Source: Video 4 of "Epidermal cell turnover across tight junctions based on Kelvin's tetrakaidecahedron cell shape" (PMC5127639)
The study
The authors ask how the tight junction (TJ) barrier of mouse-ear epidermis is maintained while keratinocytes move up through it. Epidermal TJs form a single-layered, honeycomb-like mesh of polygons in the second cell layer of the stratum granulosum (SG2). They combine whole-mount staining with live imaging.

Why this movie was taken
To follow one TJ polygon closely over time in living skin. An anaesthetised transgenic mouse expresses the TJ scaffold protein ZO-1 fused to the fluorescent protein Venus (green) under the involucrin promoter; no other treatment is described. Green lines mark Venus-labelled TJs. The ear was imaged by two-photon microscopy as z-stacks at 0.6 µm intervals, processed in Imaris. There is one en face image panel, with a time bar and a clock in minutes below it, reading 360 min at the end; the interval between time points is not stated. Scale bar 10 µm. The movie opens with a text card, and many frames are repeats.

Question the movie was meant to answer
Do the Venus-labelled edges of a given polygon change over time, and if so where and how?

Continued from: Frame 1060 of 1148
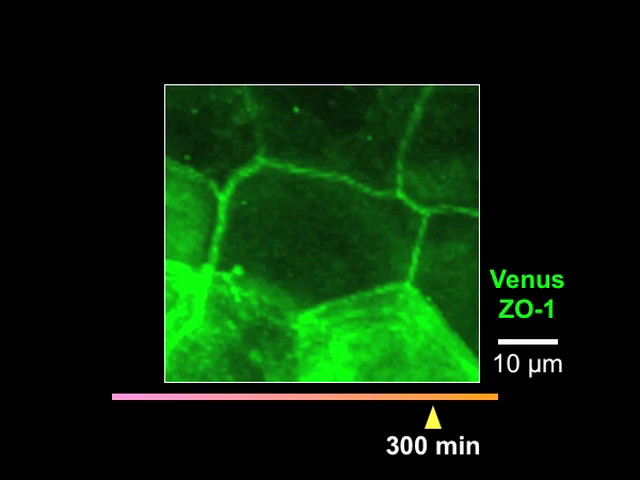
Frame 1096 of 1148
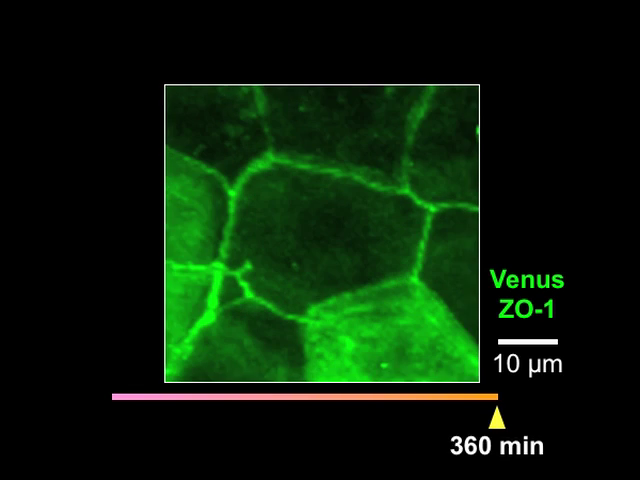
The new ring around the SG2 cell can now be followed as a closed ZO-1 outline, because the unresolved lower left side shows a junction. By 330 min a continuous, slightly kinked line joins the two lower left vertices, where there had been only haze, clumps and a short strand, and it persists and smooths by 360 min. It does not retrace the former thick edge: it lies about 2 µm further out, on the neighbour's side, and only a faint trace remains along the old course. So this side is replaced too, but outward. That would fit the lower left neighbour handing its own place to a cell with a smaller outline, which would enlarge this polygon on that side. The neighbour loses much of its diffuse, granular Venus in the same step while the one at the lower right stays bright, so the line may have been unmasked as well as assembled.

Between 330 and 360 min the bright mass at the left vertex resolves into a sharp neighbour border, and a fine strand strengthens between the new edge and the thick line beside it, enclosing a small triangle. Those neighbours may still be mid-handover.

The upper and left edges stay continuous; the upper side broadens toward 360 min, which could be renewed doubling or focus.

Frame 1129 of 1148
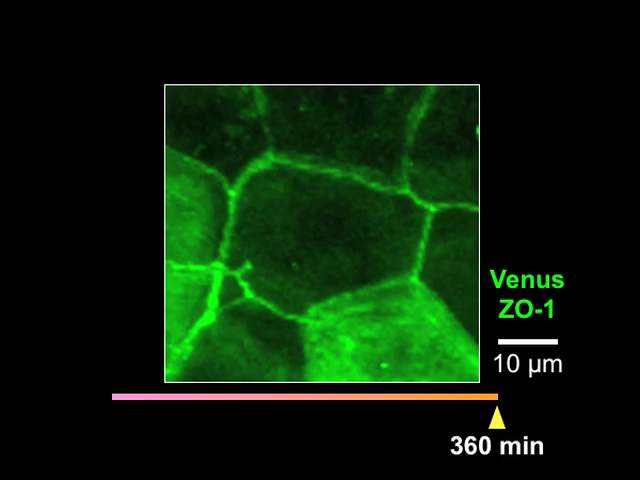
The tissue does not advance: the clock stays at 360 min and every ZO-1 edge keeps its place and brightness, so the SG2 cell ends the movie inside a single main outline. The old junction went at different times on different sides: it weakened first at the right-hand corner and near the old upper vertex, then at the upper flanks, all of which cleared by 270 min, and last on the left. This supports edge-by-edge replacement over whole-ring loss. The lower left edge was exchanged for a line further out, probably with its neighbour's turnover, and the lower right never showed a clear handover. Without a permeability tracer the movie shows scaffold continuity rather than sealing.

The broadened upper side contains fine, closely spaced strands that meet near its ends, the extra one about 2 µm outside the main line at the upper right. They could be an early new doubling, or cortical ZO-1 beside a sloping contact. A short ZO-1 spur also projects into the cell near the lower left vertex, perhaps a junction remnant.

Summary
SG2 keratinocytes seal the epidermis through tight junctions, and each must pass its place in the barrier to a cell coming from below. Here the handover may already be under way when imaging starts. From 30 to 90 min, ZO-1 gathers into a second line 2 to 4 µm inside the old perimeter on the left and upper sides, with short strands joining old and new vertices. Both lines coexist through 120 min as the inner one becomes more continuous. By 180 min the old edge weakens at the right-hand corner and near the old upper vertex. The upper flanks dim from 180 to 240 min and are clear by 270 min; the left outer line fades, becomes distinct again and disappears by 300 min. Neighbours' borders come to meet the new ring. On the lower left, a thin line about 2 µm outside the former thick edge is resolved by 330 min, so the cell ends inside one main outline. Building before dismantling would probably keep the seal closed, and a later study describes the same order for SG2 turnover (PMC12289309).

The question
Yes: the polygon's edges change, and different sides do so at different times. The left and upper sides double and then lose the outer line: overlap is clear at 60 to 120 min (frames 433 and 847), uneven loss runs from 180 to 270 min (frames 919, 946, 961 and 991), and the left clears by 300 min (frame 1021). The lower left edge instead shifts outward by 330 min (frames 1064 and 1096). The right side is ambiguous, because the surviving line follows the outer member of the pair but starts at the new corner, and the lower right shows no clear handover. Formation may have begun before imaging, so its order is less certain than the order of loss. Depth is unresolved in this view, only one polygon is followed, and ZO-1 continuity does not prove sealing.

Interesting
1. Short ZO-1 strands link old and new vertices, and neighbour borders later reach the new corners. In fixed ear skin, the paper's Video 6 shows angulin-1, a tricellular junction protein, on such linking strands and on the interior polygon, and Video 5 reports that the interior polygon limits toxin entry. So the links here probably carry the neighbours' seal down to the new level, but this movie has no such marker. Imaging labelled angulin-1 together with ZO-1 in living skin would test it.

2. Upper edges clear before the left edge, although both had inner partners by 60 min. Each neighbour's differentiation state or the tension on the contact may set the timing. This is a guess from one cell, and the left neighbour's bright label may exaggerate its lag. Following many polygons with a differentiation reporter, and cutting single edges by laser, would test it.

3. The lower left edge moves outward rather than inward, while that neighbour loses diffuse Venus and a small junction-bounded triangle appears beside it. The paper's model (Video 8) has a new polygon enlarge side by side as its neighbours turn over, and this could be one such step. I am fairly confident of the shift but not of the cause, since unmasking could contribute. Side views and longer imaging of that neighbour would help.

